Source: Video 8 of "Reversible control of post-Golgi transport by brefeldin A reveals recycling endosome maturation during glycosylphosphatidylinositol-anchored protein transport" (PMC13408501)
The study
Brefeldin A (BFA) inhibits the ARF activators GBF1, BIG1 and BIG2. The authors edited cells to carry a BFA-resistant GBF1 (M832L), leaving BIG1/2 sensitive, and ask how adding and removing BFA affects cargo movement beyond the Golgi. Most of the work uses HeLa cells.

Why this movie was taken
It tests the system in a second line, GBF1 M832L HEK293T. Nocodazole disrupts microtubules, so Golgi stacks are scattered rather than joined in a ribbon. Green is NeonGreen::GPI (NG::GPI), a GPI-anchored cargo held in the ER and released together by biotin methyl ester (RUSH system). Magenta is GalT::iRFP, a trans-Golgi marker; overlap looks white. The file opens with a title card. A later part is labelled 'BFA washout at 60 min' and its printed clock reaches 120 min, apparently counted from cargo release. Whether other conditions are shown, and in what order, is unsure; read the labels. Frame interval and scale bar length are not stated for this movie.

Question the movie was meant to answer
Where is the GPI-anchored cargo relative to the trans-Golgi marker over time, and does this differ with BFA and after its washout?

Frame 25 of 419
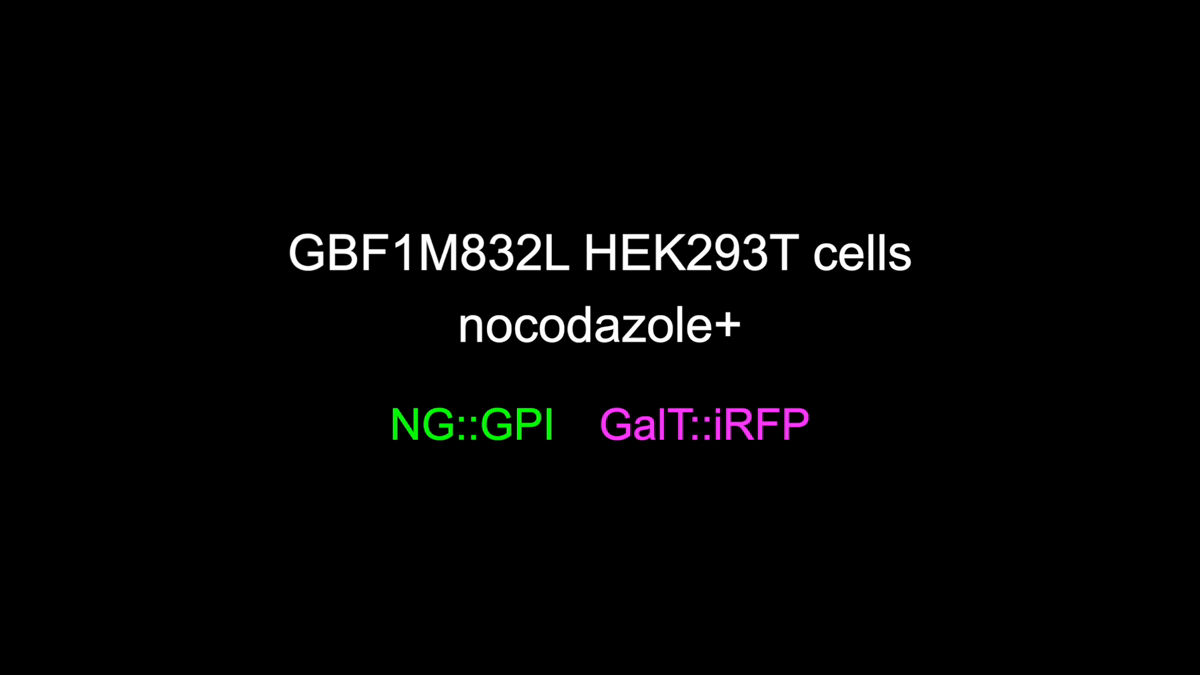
The system is the secretory route of HEK293T cells, from the ER through the Golgi to the plasma membrane. NG::GPI is a lipid-anchored cargo hooked in the ER; biotin methyl ester frees it, so a synchronous wave should leave in COPII-dependent carriers, cross the Golgi cisternae and exit toward the cell surface. GalT::iRFP resides in trans cisternae and marks how far that wave has come. ARF GTPases drive coat recruitment along the way: GBF1 activates them mainly at the early Golgi, BIG1 and BIG2 at the trans-Golgi and TGN. In ordinary cells BFA blocks all three activators and the Golgi collapses into the ER. Here the M832L GBF1 should keep the stacks standing, so BFA becomes a selective, reversible block of BIG1/2. Without microtubules, Golgi stacks typically re-form near ER exit sites as scattered ministacks, which makes cargo ahead of or behind GalT easier to resolve. The test is whether cargo reaches the GalT compartment, separates from it and leaves, and which step depends on BIG1/2.

The state of the cells is not yet known: this frame is a title card confirming the line, nocodazole and both markers, but it shows no cells and names no BFA condition.

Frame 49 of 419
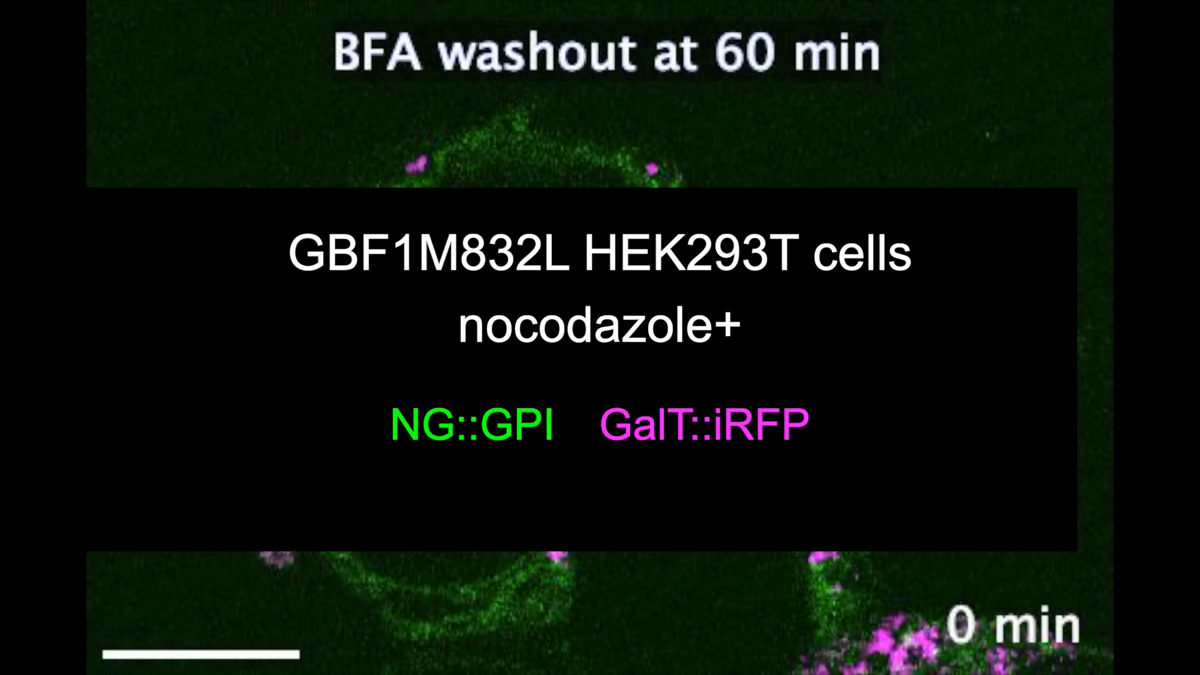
The cells are at the starting point of the wave, with cargo still held in the ER and the Golgi already broken into separate stacks. At the printed 0 min, NG::GPI lies in a faint, diffuse network with curved bands that probably include ER around the nucleus, as expected while the RUSH hook holds it. GalT::iRFP sits in compact, scattered clusters, consistent with nocodazole ministacks, and most carry little cargo. One or two look paler, which could be slight leakage before release or ER lying close by.

The label "BFA washout at 60 min" implies that BFA acts on these cells during the first hour. If it is already present, the discrete GalT clusters mean that the trans-Golgi enzyme has not collapsed into the ER, as resistant GBF1 would predict; if it was only just added, they say nothing yet. The title still hides most of the cells, so this is a partial baseline.

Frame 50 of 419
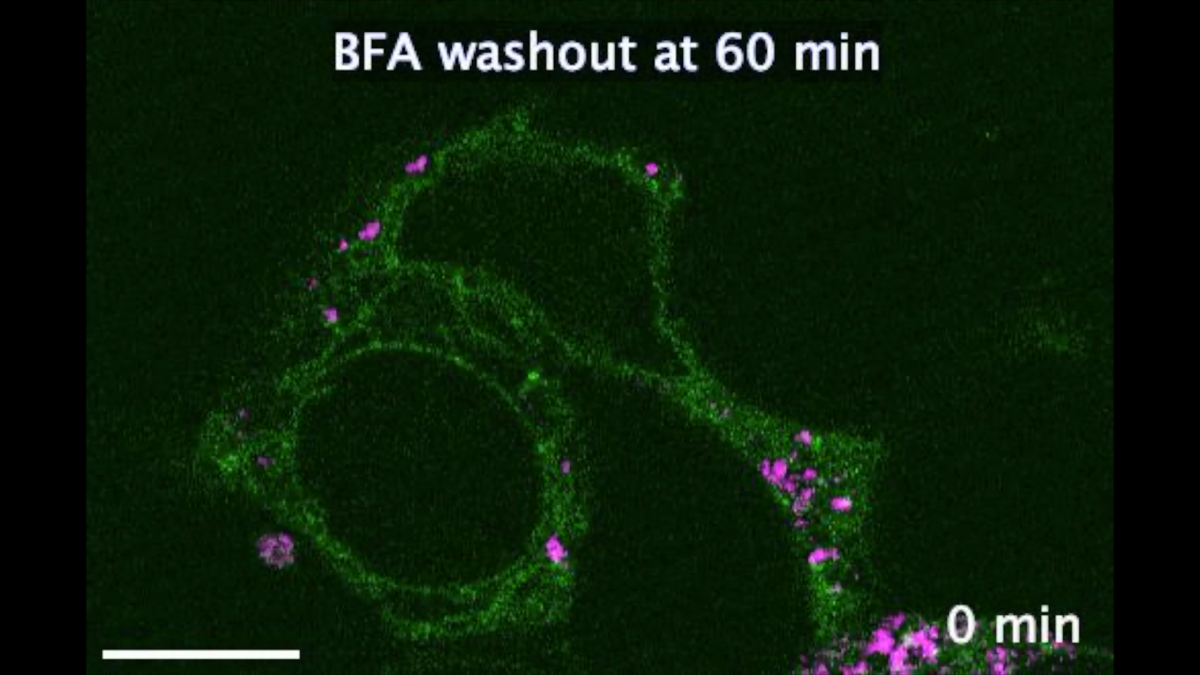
The clock still reads 0 min, so no transport has happened; with the title gone, the cells give the full baseline. NG::GPI is still in the ER: it forms a continuous rim around one large nucleus, which is the nuclear envelope, and a fuzzy network through the thin surrounding cytoplasm. This firms up the earlier guess about perinuclear ER, and no sharp plasma membrane outline argues against much prior escape to the surface.

GalT::iRFP marks separate bodies spread through the cytoplasm, some beside the nucleus and others near the cell edge, as expected when dynein can no longer gather stacks along microtubules. Most lack concentrated cargo. One small cargo spot without GalT could be an ER exit site, dense ER or a little leaked cargo; a still image cannot say which. The paler body noted earlier lies outside the visible ER, so it is weak evidence for leakage into a ministack.

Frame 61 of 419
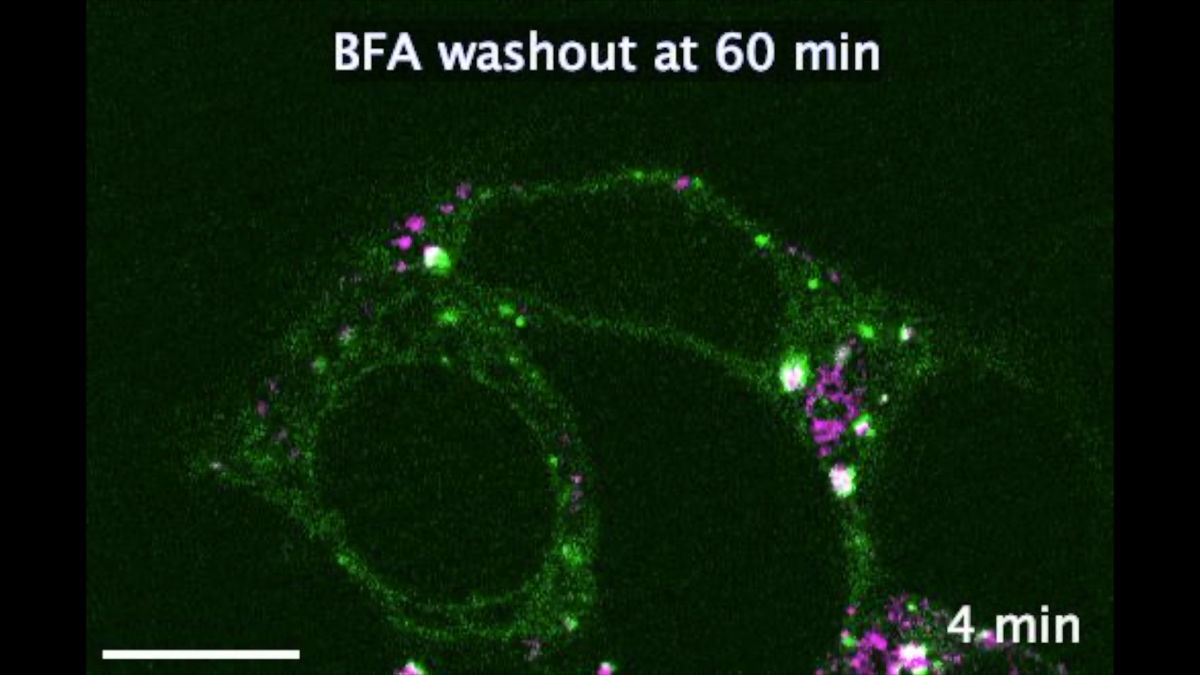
The freed NG::GPI is leaving the ER and has begun to reach the Golgi. By 2 min a few GalT bodies already carry concentrated cargo, and by 4 min bright, cargo-loaded stacks stand out in several places. COPII budding from ER exit sites probably drives this. Delivery can be this quick because nocodazole ministacks typically sit beside exit sites, so little long-range transport is needed.

On the loaded bodies, cargo often extends beyond GalT as a cap or rim, probably earlier cisternae filling next to trans cisternae. New cargo spots without GalT are likely exit sites, ER-Golgi intermediates or early cisternae; post-Golgi carriers seem less likely so soon. The wave is incomplete: the nuclear envelope still holds cargo, and a ring-like GalT cluster remains almost cargo-free beside filled stacks. That cluster may be poorly supplied Golgi, or GalT outside functional stacks.

GalT remains punctate, but it is too early to credit resistant GBF1. The cells shift between time points, so individual stacks cannot be matched securely.

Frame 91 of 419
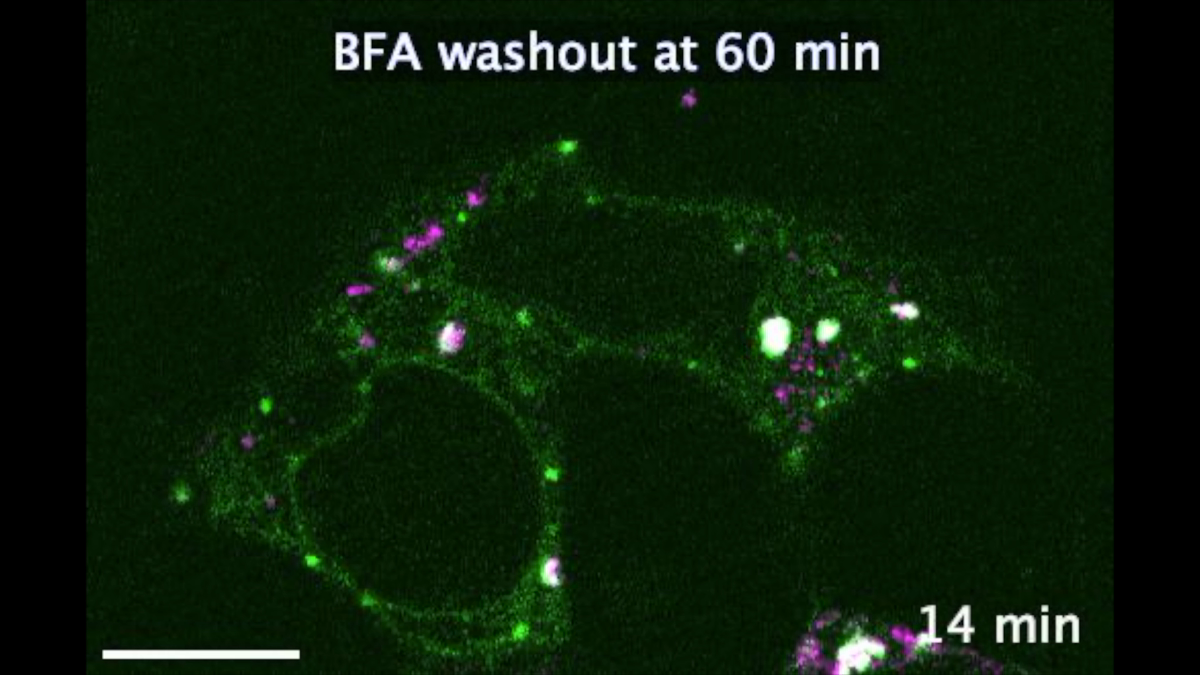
NG::GPI is filling the trans-Golgi. At 4 min cargo flanked GalT as a cap, but by 8-14 min the largest stacks are bright with both markers almost throughout, so the wave has probably moved from early cisternae into the GalT compartment, although near-saturated signal could hide finer layering. Stacks are not in step: one beside the left nucleus, loaded by 6 min, still has cargo to one side of GalT at 14 min. ER export continues, since the nuclear envelope and network still hold cargo, and the cargo-only spots are probably exit sites or intermediates.

The ring-like GalT cluster breaks into small, dimmer spots and stays cargo-poor beside filled stacks. This favours GalT outside working Golgi, perhaps in endosomes or lysosomes, over a slow stack.

GalT shows no obvious spread into the ER. If BFA is present, that fits resistant GBF1, though nocodazole itself slows BFA-induced collapse. No clear surface outline of cargo has formed; at 14 min this need not mean a block.

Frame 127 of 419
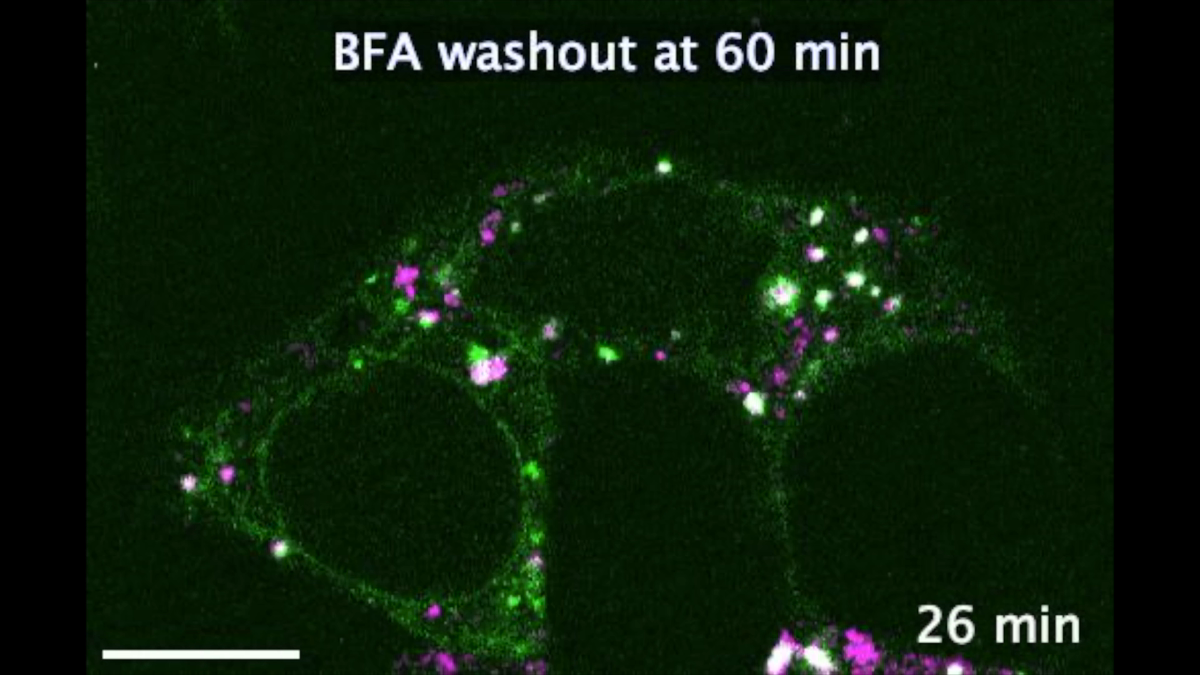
The cargo is now spread across many ministacks, and some hold it in a zone distinct from GalT. At the lower right of the left nucleus, a cargo-rich, GalT-poor bead sits against a mixed body from about 18 to 24 min. The stack above that nucleus shows a similar lobe at 16-18 min and again at 24-26 min, so its intermittence may reflect tilt or focus. These zones could be TGN or a post-Golgi compartment that cargo has entered, or early cisternae still being supplied; without a cis or TGN marker, direction is unresolved.

In the right-hand lobe of the upper cell, the largest stack looks smaller at 26 min, with several small double-positive bodies nearby. Fragmentation is possible, but so are stacks moving into focus.

The left cell's nuclear envelope stays about as strongly labelled as before, so much of the cargo is still in the ER and export continues. A cargo-only spot in the thin cytoplasm under the upper cell's nucleus barely moves from 20 to 26 min, which suits an exit site or tethered compartment, though nocodazole would also slow a carrier. GalT stays punctate in these two cells and no clear surface outline has formed, so cargo exit is still unproven.

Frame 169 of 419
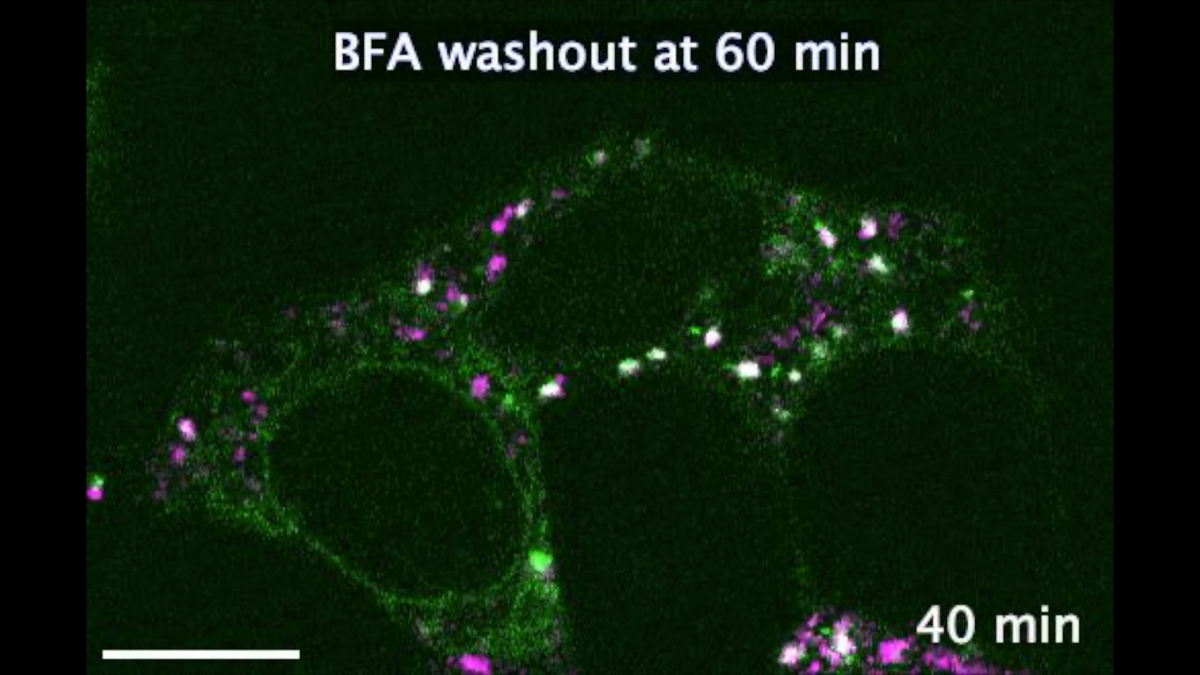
The cargo is increasingly found in the same bodies as GalT, with no sign that it has cleared the Golgi. In the thin cytoplasm under the upper cell's nucleus, NG::GPI and GalT together mark one body at 28 min and a row of several by 36-40 min. These are probably loaded ministacks drifting into the focal plane, since nothing shows new stacks forming. The cargo-only spot noted there is replaced by a double-positive body at 28 min, so it was more likely part of a ministack than a separate exit site or carrier.

The cargo lobe on the stack above the left nucleus stays bright to 30 min, then fades to diffuse signal by 34 min, leaving mainly GalT by 38-40 min. At the lower right of the same nucleus, however, a bead rich in cargo and poor in GalT stays bright from 34 to 40 min. The upper cell's largest stack dims after 34 min. Cargo exit could explain the losses, but GalT also dims in that large stack, which favours loss of focus or dispersal.

The nuclear envelope still holds cargo and no sharp surface outline has appeared. If BFA is present, this fits slowed trans-Golgi export, but without an untreated comparison it cannot be assigned to BIG1/2.

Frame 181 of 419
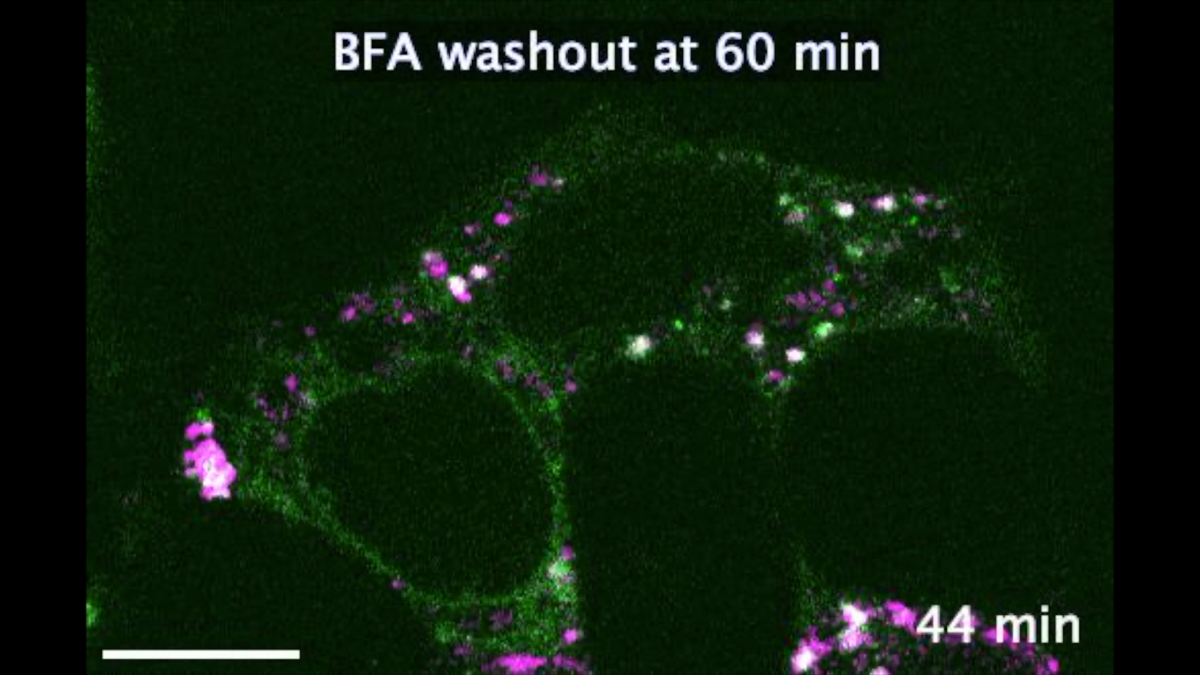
The cargo still sits mainly in and beside GalT ministacks at 44 min, with no sign of a wave leaving for the surface. The row of double-positive bodies under the upper cell's nucleus, complete at 40 min, is down to one main body by 42 min, apart from those near its right-hand lobe, while the diffuse ER there persists. Because GalT disappears along with the cargo, these stacks more likely left the focal plane than emptied.

A large GalT cluster appears at the left cell's outer edge by 42 min and stays through 44 min. Golgi clustering that fast is unlikely without microtubules, so it probably moved into focus with the cell edge. Its paler patches show some cargo overlapping GalT, but its loading is uneven.

The cargo-rich bead at the lower right of the left nucleus overlaps GalT by 42 min and then dims, so at 40 min it was probably one side of a ministack rather than a free carrier. The nuclear envelope still holds cargo. GalT remains punctate in the left and upper cells, and export before washout is still unproven.

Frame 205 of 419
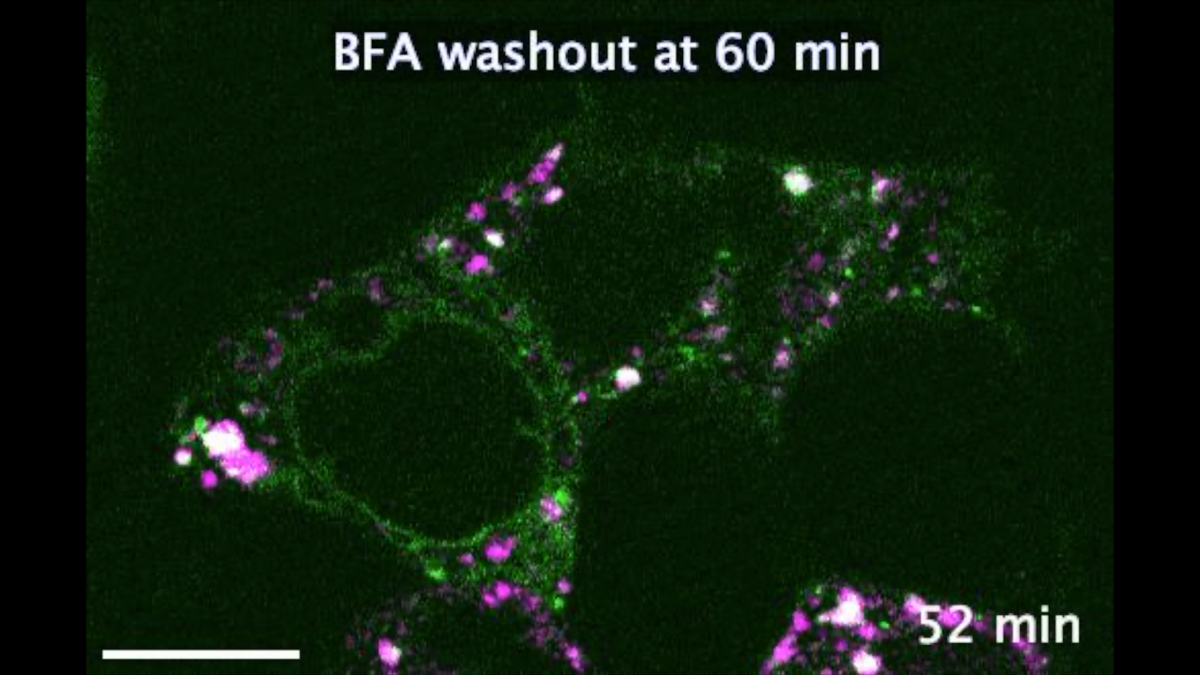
The ministacks are still holding cargo just before washout. The double-positive bodies under the upper cell's nucleus and along the upper edge of its right-hand lobe can be followed with reasonable confidence from 46 to 52 min, and both markers stay bright in them. This is better evidence for retention than stacks that drifted out of view, though continued ER supply could offset slow exit.

The large GalT cluster at the left cell's edge becomes divided: by 50 min one side is rich in cargo, and by 52 min that side is almost saturated with both markers while the other remains mainly GalT. Cargo may be filling some of its stacks, but the cluster also changes shape, so differently loaded stacks may simply have turned into focus. A cargo-rich spot beside it could be TGN, a post-Golgi compartment or an early cisterna.

At the left nucleus's lower right, cargo is bright again at 46-48 min and borders GalT at 52 min, so its earlier dimming was not emptying. The nuclear envelope remains labelled, and no sustained surface outline has appeared.

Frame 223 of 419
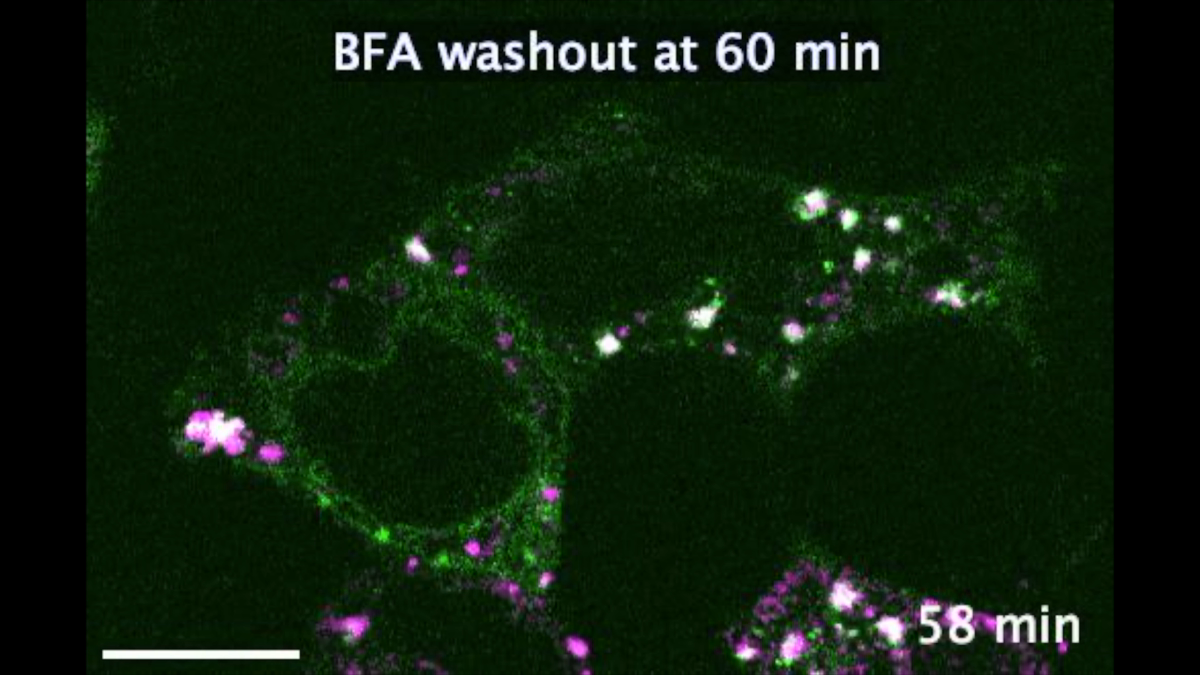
The ministacks reach the end of the pre-washout period still loaded with cargo. In the upper cell's right-hand lobe, a group of compact bodies containing both NG::GPI and GalT is evident by 54 min and persists to 58 min, as do those under its nucleus; cargo covers most of the GalT area there. Some have a cargo-rich edge, but none clearly sheds cargo. Their appearance within one time point, while the smaller GalT spots nearby thin out, points to a change in focal plane more than to new filling.

The left cell's GalT cluster keeps a cargo-rich core with GalT-rich, cargo-poor flanks, and a GalT body separates from its end at 58 min. New cargo-only spots below the nucleus lie along labelled ER, so exit sites are likelier than post-Golgi carriers. In the lower right-hand cell, GalT also forms faint bands at what are probably nuclear edges by 56-58 min, so some of it lies in the ER there while BFA is still on, if the label is read correctly.

The nuclear envelope is still labelled with cargo. A faint line along the upper cell edge at 54-56 min could be surface cargo or thin peripheral ER, so some slow leakage remains possible. This is the baseline for washout.

